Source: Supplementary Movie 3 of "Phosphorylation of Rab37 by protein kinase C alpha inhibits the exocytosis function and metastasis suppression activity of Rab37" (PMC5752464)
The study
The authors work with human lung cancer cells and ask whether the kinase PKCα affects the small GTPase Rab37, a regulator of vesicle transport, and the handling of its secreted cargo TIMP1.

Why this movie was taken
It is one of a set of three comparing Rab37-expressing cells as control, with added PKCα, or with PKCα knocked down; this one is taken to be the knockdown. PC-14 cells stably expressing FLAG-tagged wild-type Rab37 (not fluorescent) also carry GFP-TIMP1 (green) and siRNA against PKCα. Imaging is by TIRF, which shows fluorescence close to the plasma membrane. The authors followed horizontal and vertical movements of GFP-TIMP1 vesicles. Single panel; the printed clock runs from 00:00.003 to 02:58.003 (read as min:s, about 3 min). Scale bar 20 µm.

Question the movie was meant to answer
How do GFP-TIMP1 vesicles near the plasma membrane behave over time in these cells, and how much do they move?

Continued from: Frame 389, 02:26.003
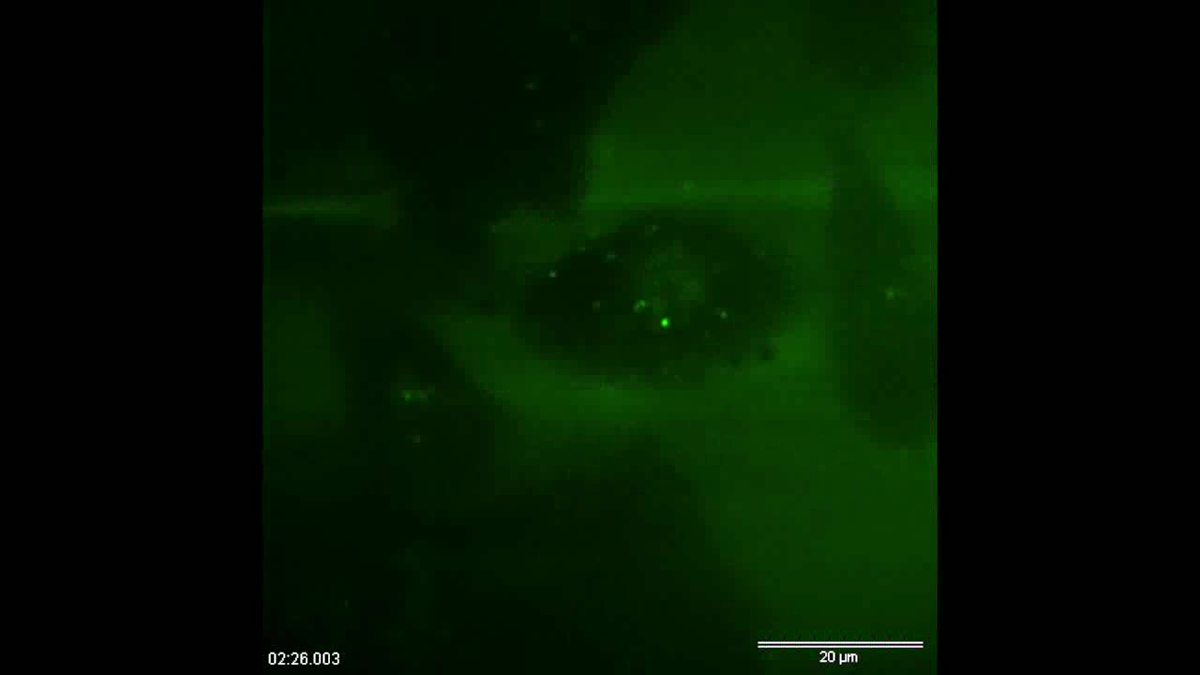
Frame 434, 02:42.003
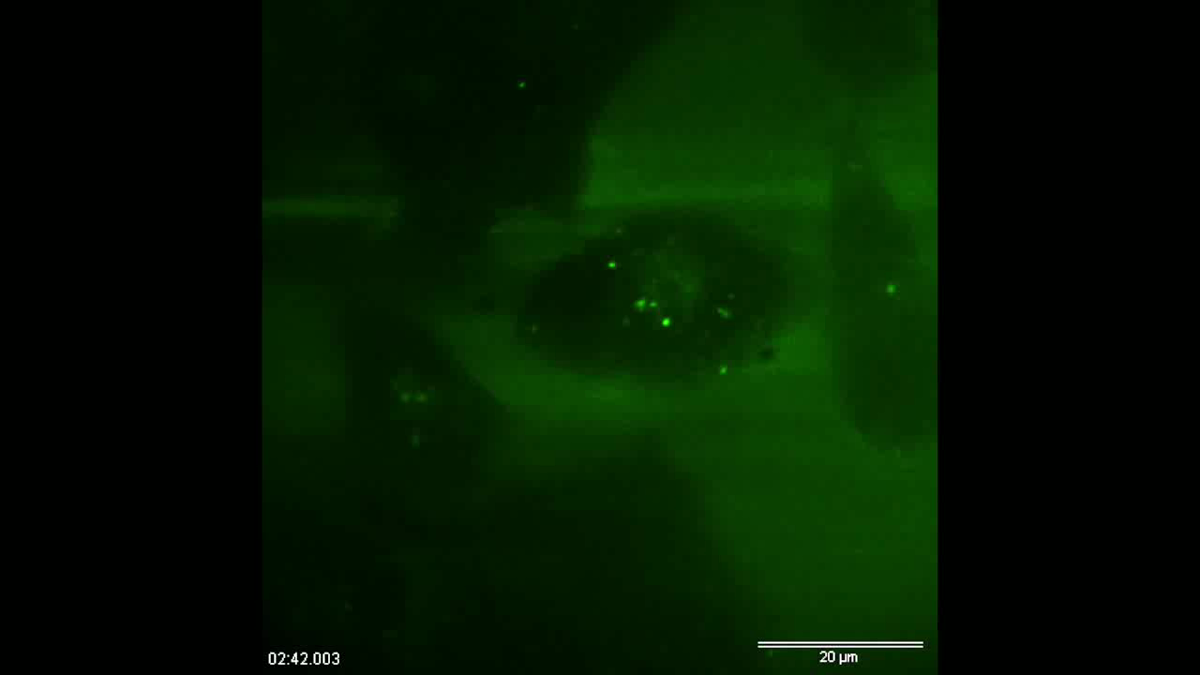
The central cell holds its inner TIMP1 store in place while moving and returning carriers along one stretch of margin. The bright vesicle on the cluster's lower rim hardly moves in 16 s, which strengthens the case for tethering. Its dimmed neighbours reappear by 148 s, so they had not been lost, and a companion stands beside them from 154 s.

Faint lower-margin spots appear by 148 s. One brightens at 150 s and travels about 1.9 µm toward the blunt end by 154 s, roughly 0.5 µm/s, probably active transport along the edge. It is missing at 156 s despite the brighter field, but a spot is back by 160 s within about 0.5 µm of where it stopped, fitting bobbing or refilling of a favoured site. Toward the narrow end, a carrier is bright by 156 s and holds, probably after vertical approach.

In the cell alongside, off the blunt end, a new carrier creeps about 2 µm along its edge between 150 and 160 s, then is faint at 162 s without a visible release cloud. The lower one sharpens again almost in place, consistent with repeated approach. The upper cell's carrier shifts about 1 µm, mostly by 154 s, and brightens.

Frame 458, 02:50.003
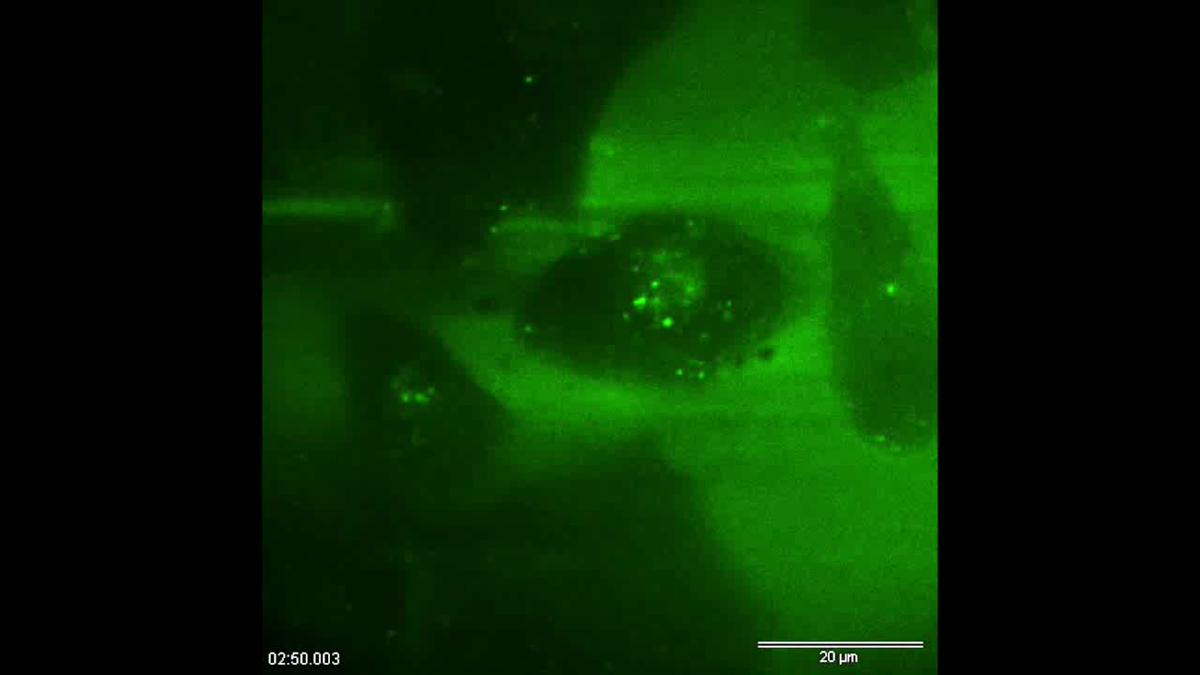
The central cell keeps part of its inner TIMP1 store anchored while emptying and refilling sites around it. The carrier on the narrow-end side of the cluster is lost between 162 and 164 s although the field brightens. With no visible release cloud, retreat, unresolved fusion or a fast run toward the cluster all fit. The blunt-end carrier, held in nearly one place for some 100 s, loses about two-thirds of its contrast by 170 s without moving, more like slow sinking or bleaching than sudden release. At the lower margin, one carrier dims by 164 s, stays faint through 168 s, then gives way by 170 s to spots 3–5 µm toward the narrow end, more likely separate vertical arrivals than one run.

Inside, the lower-rim vesicle again barely moves. Its companion dims from 166 to 170 s while a vesicle about 2 µm higher in the cluster brightens; both are visible at 168 s, so this is an exchange of two carriers, not a move. The ribbon's stronger signal mostly follows the field.

In the cell off the blunt end, the lower carrier holds, while the creeping one brightens by 166 s and is lost by 170 s, probably a brief return. The upper cell's carrier shifts about 1 µm, mostly by 164 s, then rests, fitting tethering broken by short transport.

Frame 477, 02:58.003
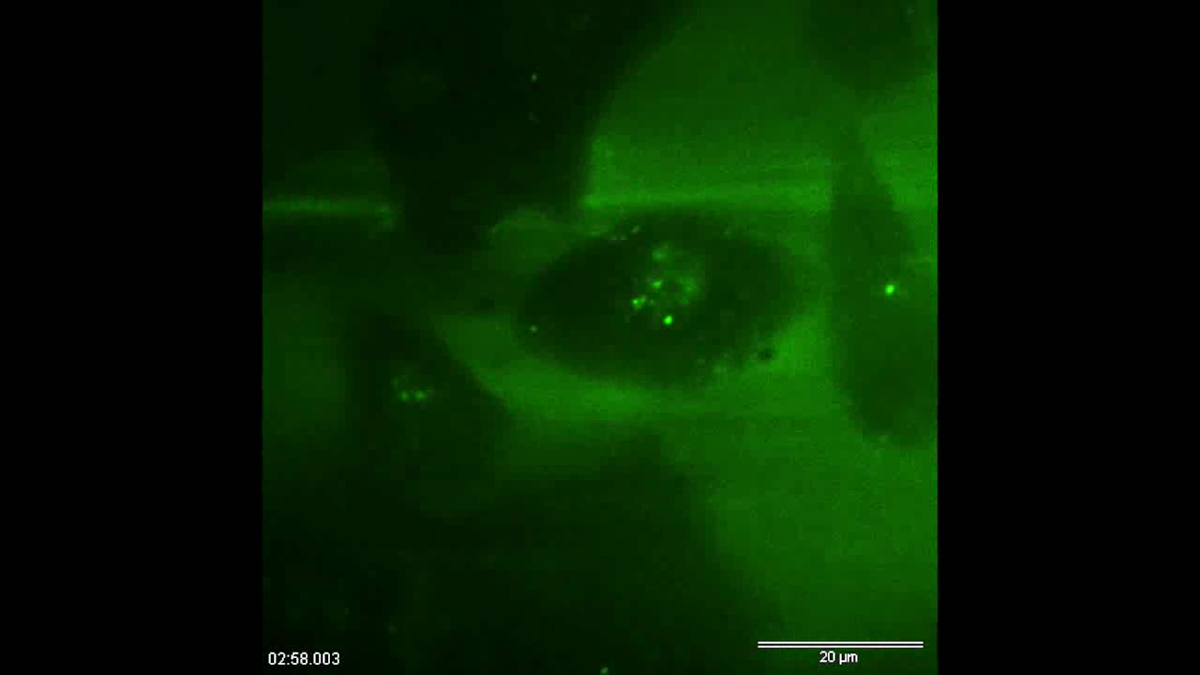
The central cell ends the movie much as it began, with an anchored inner TIMP1 store and a margin that keeps exchanging carriers. The long-held blunt-end carrier finishes its fade and is barely detectable by 174 s although the field has recovered, and the small vesicles beside it dwindle too, without a visible release cloud; slow retreat or bleaching fits better than one fusion. At the upper blunt-end margin, a carrier appears by 174 s, brightens in place by 176 s and is weak again at 178 s, probably a brief approach to the membrane. At the lower margin, one spot holds its place to 176 s and is lost by 178 s, more than field dimming explains.

The lower-rim vesicle again barely moves. The carrier in the cell off the blunt end stays bright in place through that dimming, and the upper cell's carrier shifts only about 0.7 µm.

Over three minutes, tethering and probable vertical exchange outweigh long runs, with no unambiguous fusion. Cargo thus remains mobile under the presumed knockdown, but an effect of PKCα cannot be read from this movie alone.

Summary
PC-14 cells package GFP-TIMP1 into carriers that must reach the plasma membrane to release it; overexpressed Rab37, invisible here, supports that step in related work [PMC9717497]. The central cell held most cargo in an inner store throughout. Its ribbon-like patch, probably Golgi or clustered carriers, stayed in place from 0 to 178 s, although the vesicles around it regrouped and bright ones became fewer. Carriers at the margin turned over. One probably ran outward at about 1 µm/s (4–6 s), consistent with microtubule transport; slower directed runs of about 3 µm occurred outside the central cell (8–16 s) and in the upper cell (112–120 s), and one of about 1.9 µm along the lower margin (150–154 s). Most others appeared, held and faded almost in place, suggesting approach to the membrane, tethering and retreat. One carrier on the blunt-end side held for about 100 s before fading gradually. The lower margin gained carriers by 42 s, lost some by 46 s, emptied around 104 s and was restocked by 112 s. Neighbouring cells behaved similarly; the upper cell's carrier crept, reversed and paused. No fusion was unambiguous: the faint patch at 120 s kept its place and sharpened again by 132 s, so it was probably a sinking carrier.

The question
The movie answers it partly. GFP-TIMP1 carriers near the membrane stay mobile, but mostly over short distances: among the brightest trackable spots the median net shift over 8 s is about 0.3 µm, nearly nine in ten move 1 µm or less, and directed carriers creep or run at about 0.1–0.6 µm/s. Brightening almost in place at 22–28, 52–54, 94 and 132–136 s supports vertical approach; losses at 44, 82 and 122 s, while the field was not dimming enough to explain them, support retreat or fusion. The display is rescaled to the brightest vesicle at each time point, so only contrast against the surroundings reports depth. Fusion of GFP-tagged secreted cargo elsewhere appears as a sharp spike followed by rapid decay, filmed at 5 frames per second [PMC7444259], which 2 s sampling would mostly miss. The same tracking gives nearly the same short shifts in the movie labelled as control, and smaller ones (about 0.15 µm over 8 s) in the one labelled with added PKCα. One field per condition, with different contrast, cannot establish an effect of the knockdown, and the condition itself is inferred.

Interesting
1. The central cell may use a favoured delivery zone: the lower margin toward the blunt end carries spots at 26–58, 108–120, 130–132, 152–154 and 160–168 s despite turnover. It could hold local tethers or microtubule ends; in other cells Rab6 carriers stop and fuse at cortical LL5β/ELKS sites [PMC5399970]. Confidence is moderate for reuse, low for cause. Test by mapping arrivals alongside microtubules, ELKS, cortical actin and exocyst.

2. The cell off the blunt end shows a spot at one slowly drifting site in 84 of 90 time points, moving only about 2.7 µm in three minutes while its contrast rises and falls about tenfold (bright at 28, 96, 136 and 178 s). One tethered carrier probably bobs there, though several could use the site during the short gaps. Confidence is moderate to high for one site, moderate for one carrier. Test with faster TIRF, photoactivatable TIMP1 and a pH-sensitive tag that separates retreat from fusion.

3. The cell beyond the central cell's narrow end keeps its cluster in place, but the cluster's signal above its surroundings falls by about half in the first 80 s, and bright puncta drop from about four to two. The central store also loses bright puncta, from about eight to four. Stores may be draining without full refilling, but the background in the control-labelled movie falls by half, so bleaching is a strong alternative. Confidence is low. Test with volumetric imaging, a Golgi marker and a bleaching control.

